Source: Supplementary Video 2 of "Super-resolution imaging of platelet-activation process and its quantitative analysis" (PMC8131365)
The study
The authors use super-resolution fluorescence microscopy, electron microscopy and live imaging to follow the shape, cytoskeleton and organelles of human platelets during activation, mostly after adding the chemical activator PMA. Platelets come from platelet-rich plasma of healthy adult volunteers, diluted in buffered saline.

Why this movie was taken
It belongs to the opening live-cell part, which looks at platelets in early contact with a glass surface; the text describes this part as without an added activator. The method is label-free 3D optical diffraction tomography (holotomography): 2D holograms taken at many illumination angles are reconstructed into a 3D refractive index map. There is no fluorescent marker; the grey levels come from refractive index, with brighter probably meaning higher. Single panel, 22 frames, no printed clock. The related figure shows snapshots 5 min apart, but the interval between movie frames is not stated. Scale bar 1 µm.

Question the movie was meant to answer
What happens to the outline, size and refractive index signal of a living platelet during early contact with glass?

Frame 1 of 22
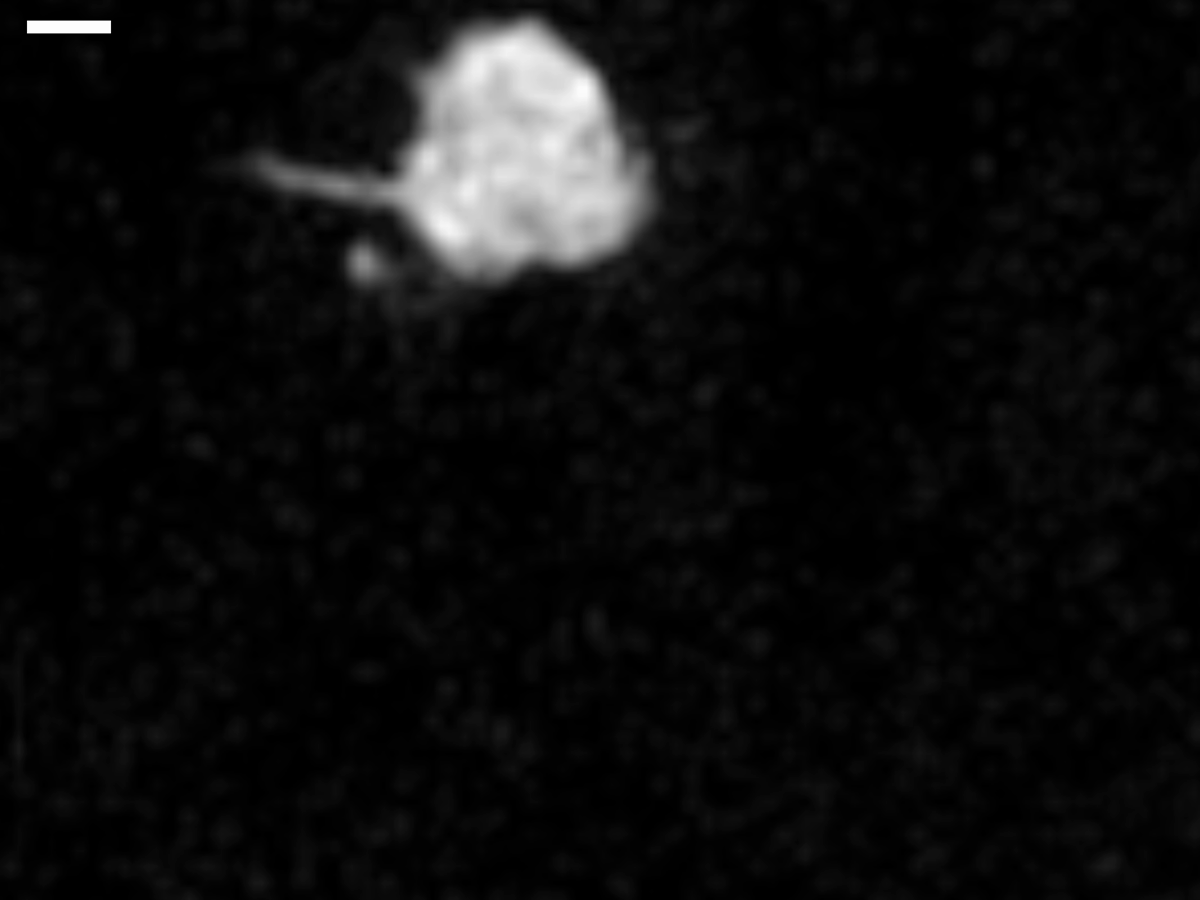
This is a single human platelet, an anucleate fragment shed by a megakaryocyte. At rest, a ring of microtubules and a spectrin-actin membrane skeleton hold it as a smooth disc, packed with alpha granules, dense granules, mitochondria and internal membrane. In other work, adhesion through receptors such as the integrin αIIbβ3, which can bind fibrinogen adsorbed on glass, triggers calcium signalling, actin assembly into filopodia and then lamellipodia, and granule release. With no added activator, the experiment asks how far glass contact alone drives this program. Refractive index mainly reports how concentrated protein and other dry mass are, so spreading or secretion could change the signal as well as the outline.

The platelet has already left the resting state: its body, about 3 µm across, is angular and lobed, and it extends one thin, nearly straight process about 2 µm long, most likely a filopodium stiffened by bundled actin. No broad thin sheet surrounds the body, so it is probably at an early, pre-spreading stage. The dense, mottled interior suggests crowded contents, but individual organelles cannot be identified. A separate particle of about 0.4 µm beside it could be a microvesicle, the tip of an out-of-plane process, or plasma debris.

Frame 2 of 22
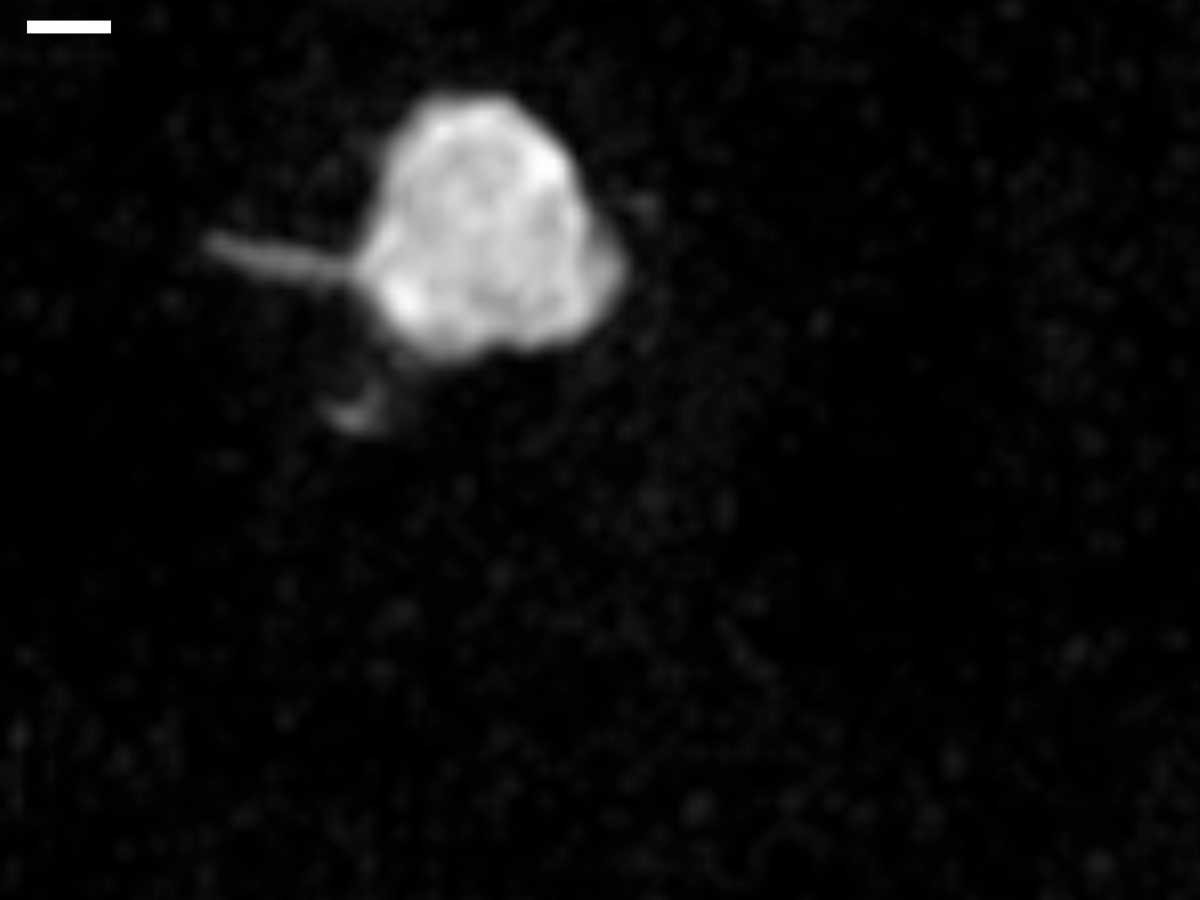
The platelet holds its early shape, and whether the glass already anchors it cannot be judged from this step. Body and filopodium shift together by about 1 µm with little rotation, and the process keeps its length of nearly 2 µm and its angle to the body. If the filopodium tip were fixed and pulling, the process should shorten, stretch or pivot, so the tip at least is not hauling the body. In the paper's companion movie a cell moves only about 0.2 µm over the same frame step, so a loose platelet is possible, but the two recordings may not match frame for frame and stage motion is not excluded.

The nearby particle follows a different path, ending roughly 1 µm farther from its earlier place relative to the body, now as a dimmer hook with a faint arm toward the platelet. That favours a flexible, partly out-of-plane process over debris, though a tumbling microvesicle remains possible.

Body size barely changes, so spreading has not clearly begun. The small corner above the filopodium has softened, and the lower-index bulge on the opposite flank persists, perhaps a thinner protrusion. The dense periphery looks more continuous, but a slight focus change could explain this.

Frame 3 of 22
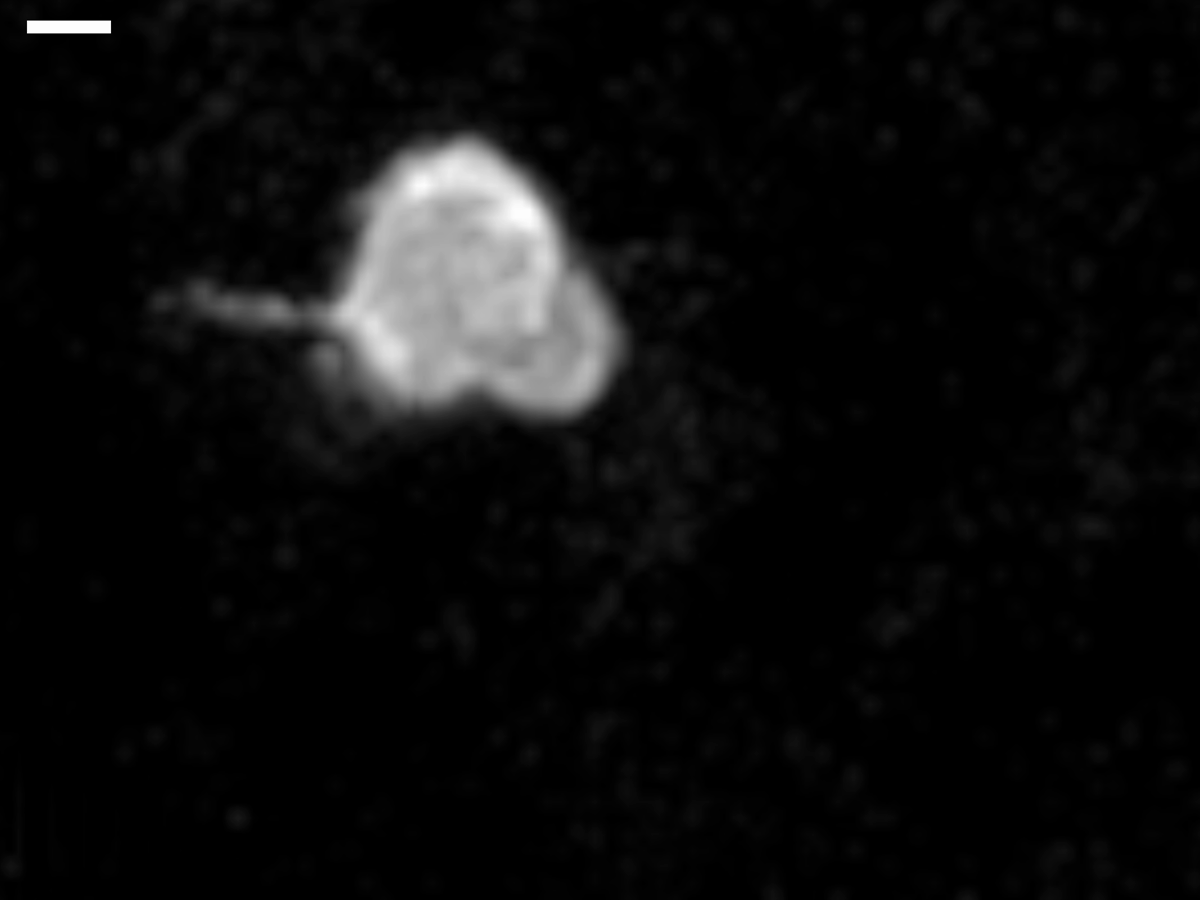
The platelet is pushing out a broad, rounded lobe on the flank opposite the filopodium. The former bulge there now stands out over more than 1 µm, separated from the dense body by a deeper notch. Its smooth outline and lower refractive index suggest cytoplasm with few organelles, so it may be an early lamellipodium driven by branched actin or a pressure-driven bleb where membrane has detached from the cortex. A tilt of the disc could also bring it into view.

The central cytoplasm has dimmed by nearly a fifth while the body's edge stays dense, which could reflect flattening, dilution or contents moving into the lobe, though a focus shift is possible; it does not demonstrate granule release.

The whole image of the platelet has moved by roughly half a micrometre, filopodium included. A cell in the companion movie moves much the same way over this step, so most of the shift is probably stage motion and says little about anchorage. The process is slightly longer, with a fainter, bent tip. The hook is gone, leaving only a faint spot near the filopodium base, which fits an out-of-plane process but does not prove it.

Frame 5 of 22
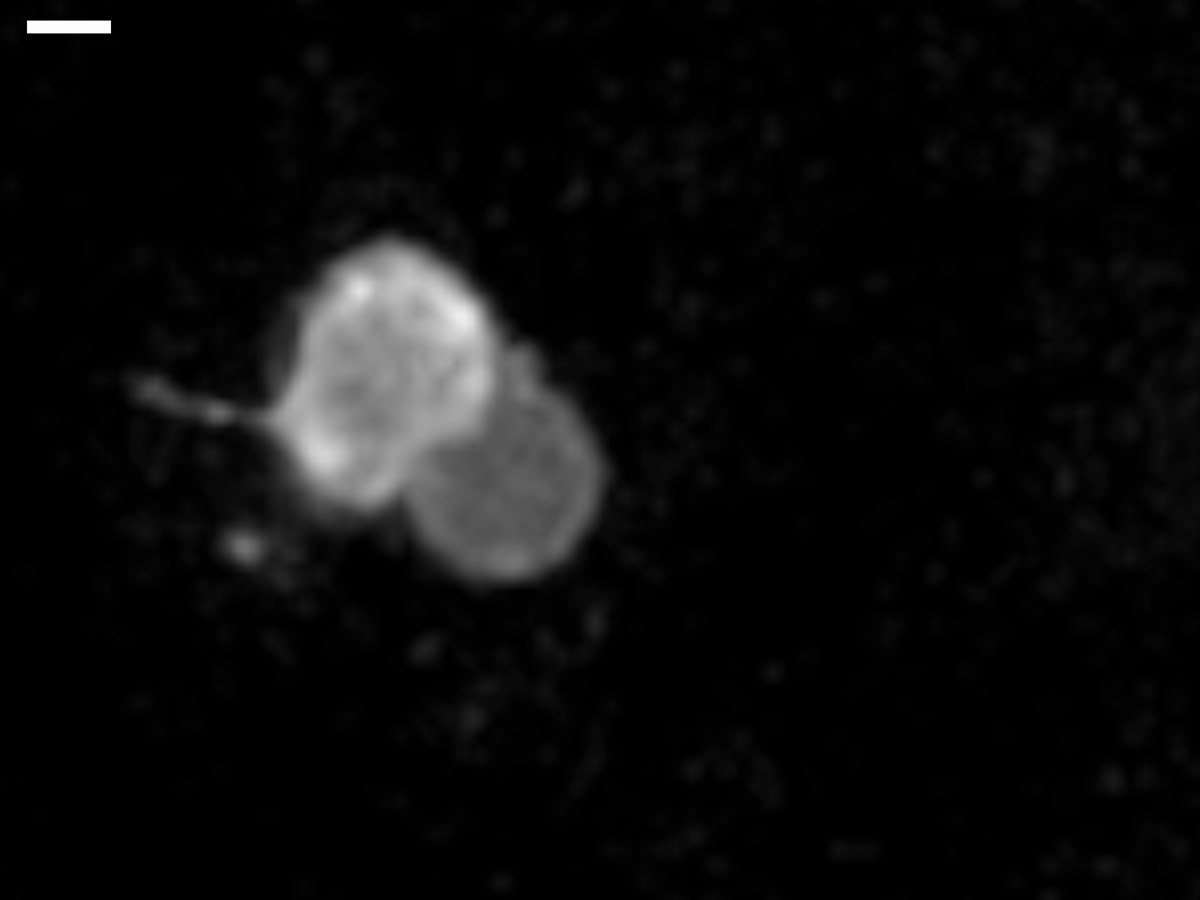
The platelet is inflating its flank lobe into a balloon, probably by taking up water. The lobe grows into a smooth, nearly round compartment about 2.5 µm across, while its refractive index falls step by step and only a thin rim stays brighter. Dilution of its dry mass fits this better than the earlier lamellipodium idea, and simple tilt explains it poorly because the dense body keeps nearly the same outline. In other work, collagen-stimulated platelets balloon by a coordinated entry of sodium, chloride and water (PMC6012506), and ballooning depends on external calcium (PMC5459805); such platelets often expose phosphatidylserine, but nothing here reports calcium or lipid.

The boundary between body and balloon stays sharp, so most organelles and cytoskeleton probably remain in the body. Its interior dims by about a tenth to a fifth, as if some diluted or left for the balloon, and a small bud appears at the junction.

The filopodium persists, thinner and shortened from about 1.9 to 1.6 µm. A cell in the companion movie makes the same frame-to-frame shifts to within a few hundredths of a micrometre, so the whole field is moving and the platelet probably stays put on the glass. The nearby spot now lies over 1 µm from the filopodium base with no visible link, so a free microvesicle or debris is plausible.

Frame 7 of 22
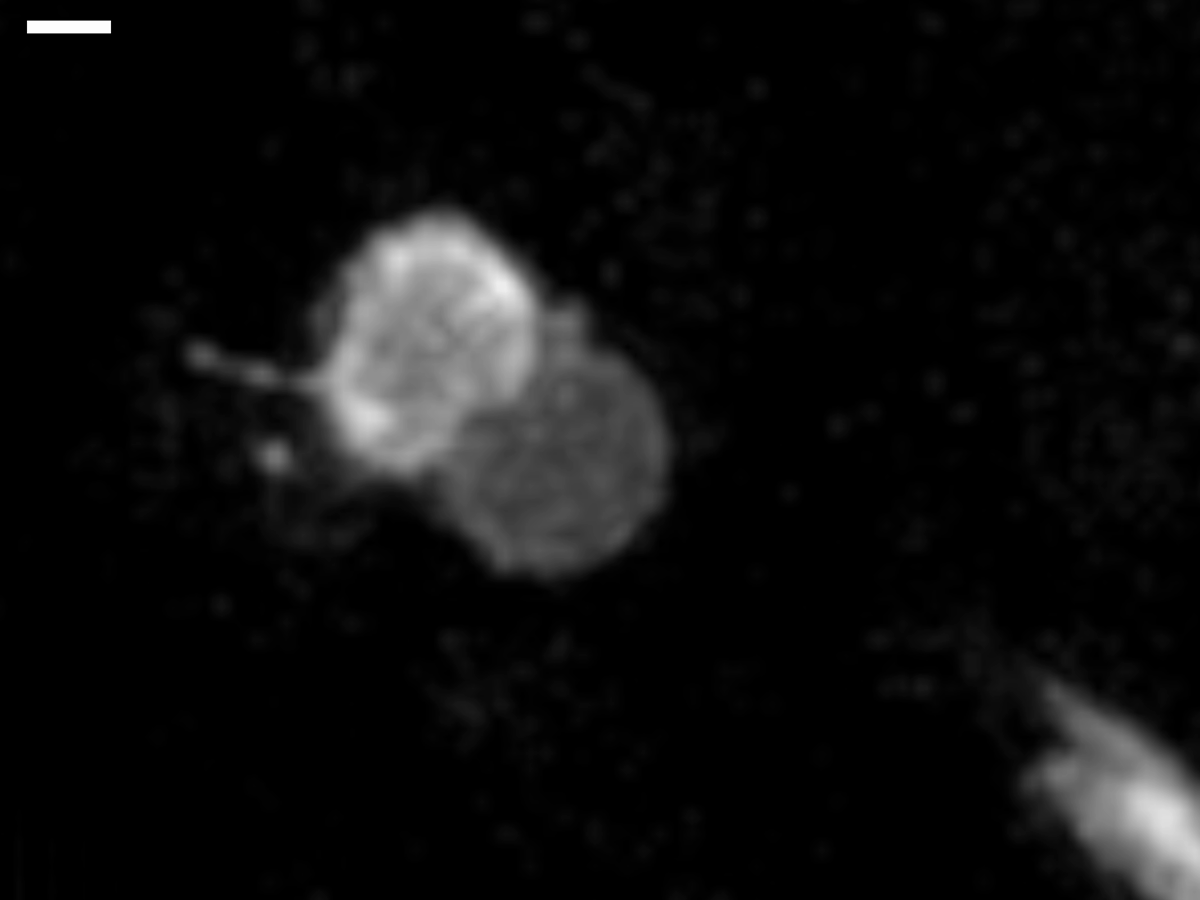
The balloon keeps swelling, most likely because salt and water still enter faster than the platelet can pump them out. It widens from about 2.5 to 2.9 µm, roughly a 1.7-fold volume gain if spherical, while its refractive index signal drops by about a fifth and its brighter rim fades. That fits continued dilution under a stretching membrane, rather than actin-driven spreading. The dense body hardly changes size, and its peripheral dense patches persist, so its cytoskeleton and packed organelles probably still resist the swelling. The junction bud remains, perhaps a second weak spot in the cortex.

The filopodium is only marginally shorter, about 1.5 µm, and keeps its angle. The image shifts back and forth by up to about 1 µm, but a cell in the companion movie does the same to within 0.1 µm, so this is field motion and the platelet itself stays in place. The nearby particle moves about relative to the body without leaving that flank, which favours an out-of-plane tether over a free particle.

A dense, streaked object, perhaps another platelet or blood cell moving during acquisition, has arrived without touching this one, so it did not start the ballooning by contact.

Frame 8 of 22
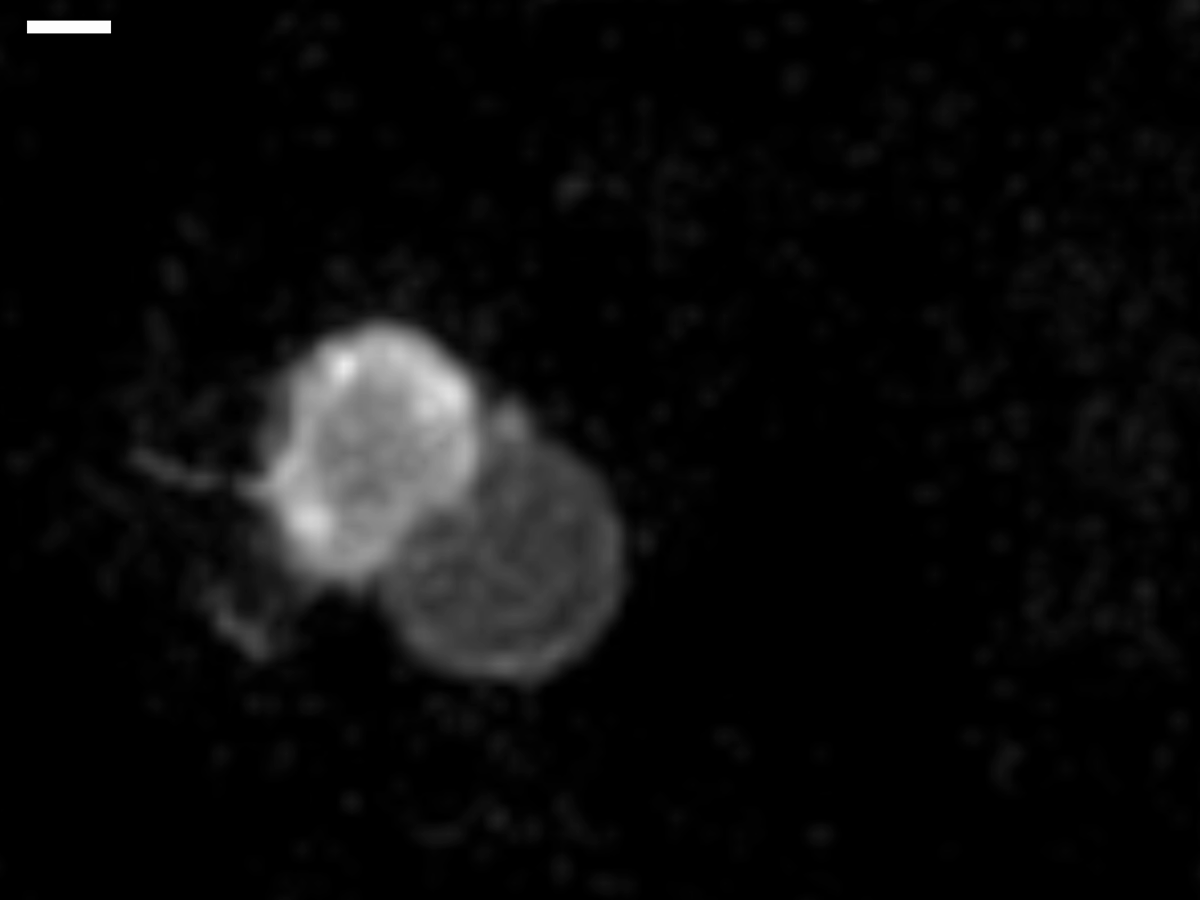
The balloon is still taking up fluid, but this step is small: it widens only slightly, to about 3.0 µm, less than a tenth more volume if spherical, while its interior refractive index signal falls by about an eighth. Its rim stands out again along the far side, so the fading in my last note probably reflected focus rather than steady loss of material from the edge. The rim could be membrane with some remaining cortex.

The dense body keeps its size, while its edge material looks more concentrated in three patches around a slightly dimmer centre. Organelles or cytoskeleton may be gathering peripherally, though a focus change could do the same. The junction bud persists without inflating.

The image shifts about 1.4 µm without turning, and a cell in the companion movie makes the same shift, so the platelet has not moved over the glass. The filopodium is fainter. The particle, now a curved streak, has moved relative to the body, so it is mobile or flexible. The dense neighbour has gone, farther than the field shift explains, so it was probably unattached, and the balloon persists without it.

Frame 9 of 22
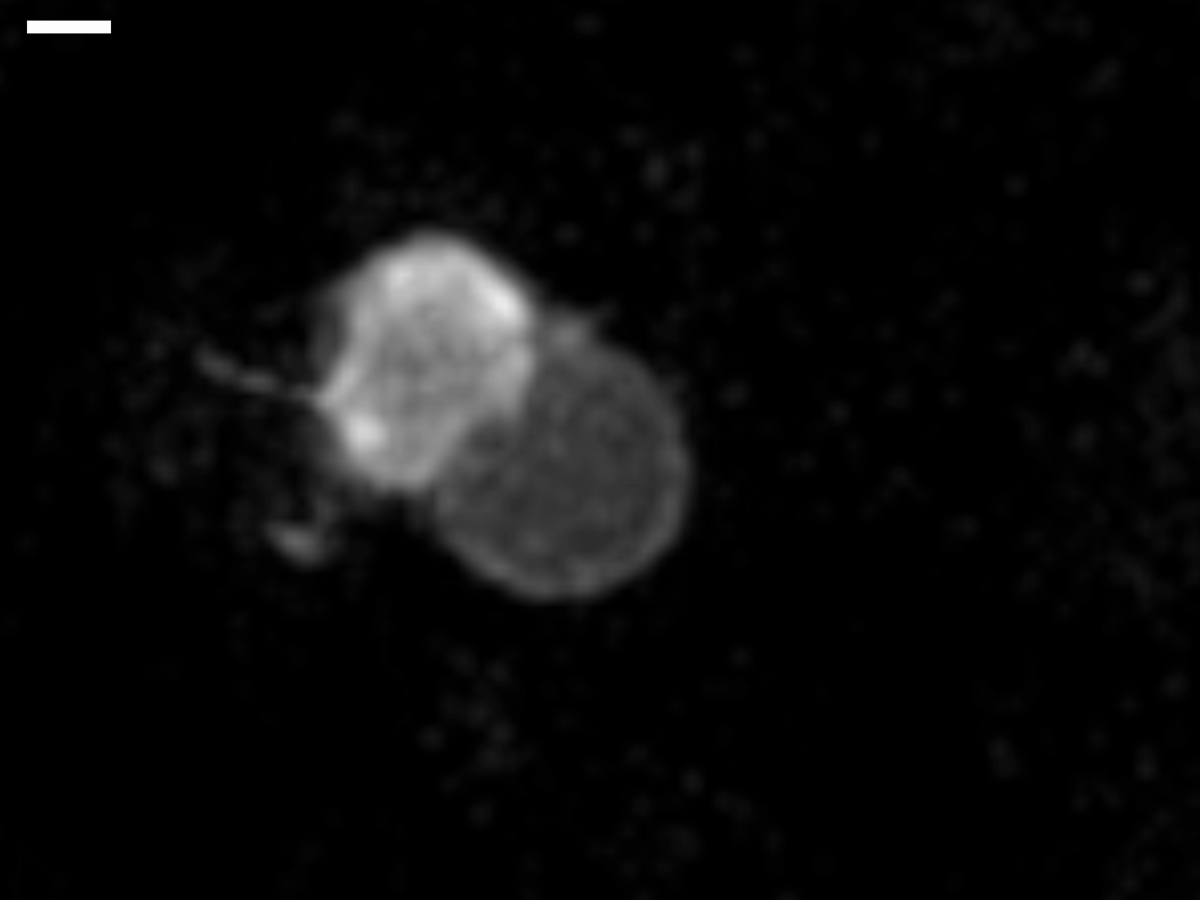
The balloon goes on swelling: it widens from about 3.0 to 3.1 µm, roughly 15% more volume if spherical, while its interior refractive index signal falls by about 6%. The step is no smaller than the last, so water entry shows no clear sign of reaching balance. The rim is now more evenly visible around the free side, so the enclosing membrane seems intact, with no sign of rupture.

The dense body keeps its size and stays sharply separated from the balloon. One of its three peripheral patches is less compact, perhaps from a focus change. The flank tapers more clearly into the filopodium, which suits a continuous actin core there. The junction bud persists but does not inflate.

Body, balloon, filopodium and particle all shift about 1.2 µm in the same direction, with almost no rotation. A cell in the companion movie shifts equally, so this is field motion, and the platelet holds its place and orientation on the glass. The particle could be tethered, but only a faint wisp hints at a link.

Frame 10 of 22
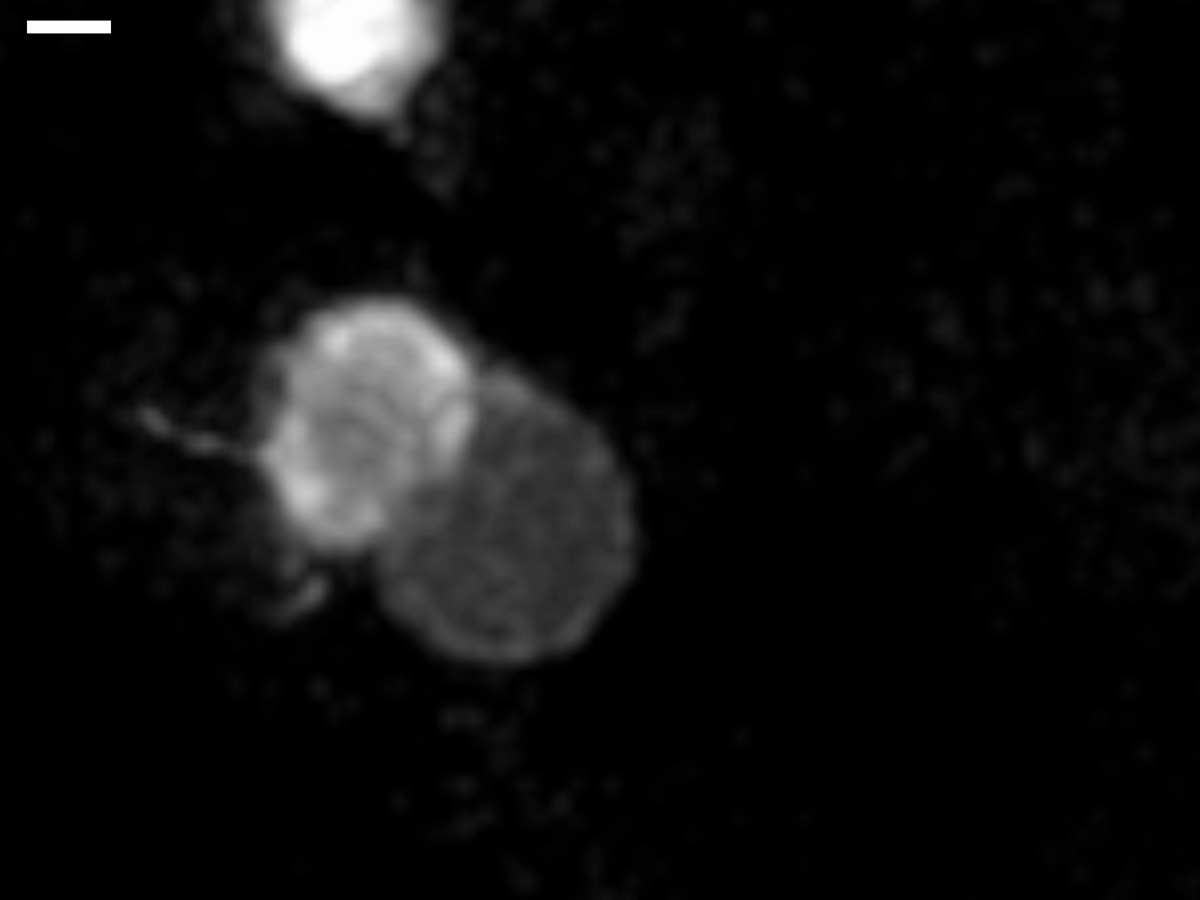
The balloon changes little in this step, with about 5% more volume if spherical and an interior refractive index signal lower by about 6%. That is near the limit of what can be measured and too short to show that water entry has reached balance. What changes is the junction: the bud no longer protrudes, and the balloon's outline runs past it as a smooth shoulder, while a denser patch stays at that place. The membrane there has probably been taken up into the main swelling with the bud's dense material, perhaps cortex, left attached beneath it. A change of focal plane could also flatten the bud's outline. The rim looks thinner but remains continuous, with no sign of rupture.

The body keeps its size, and its dense material forms a more complete band around a dimmer centre, strengthening the case for peripheral contents. The faint arcs inside could be reconstruction fringes.

Platelet and filopodium shift together by about 1 µm, matched by a cell in the companion movie, so the field has moved and not the platelet. The particle moves roughly 0.7 µm relative to them, so it is not fixed like the platelet. A very dense neighbour, probably another platelet or blood cell, appears about 2 µm away without visible contact.

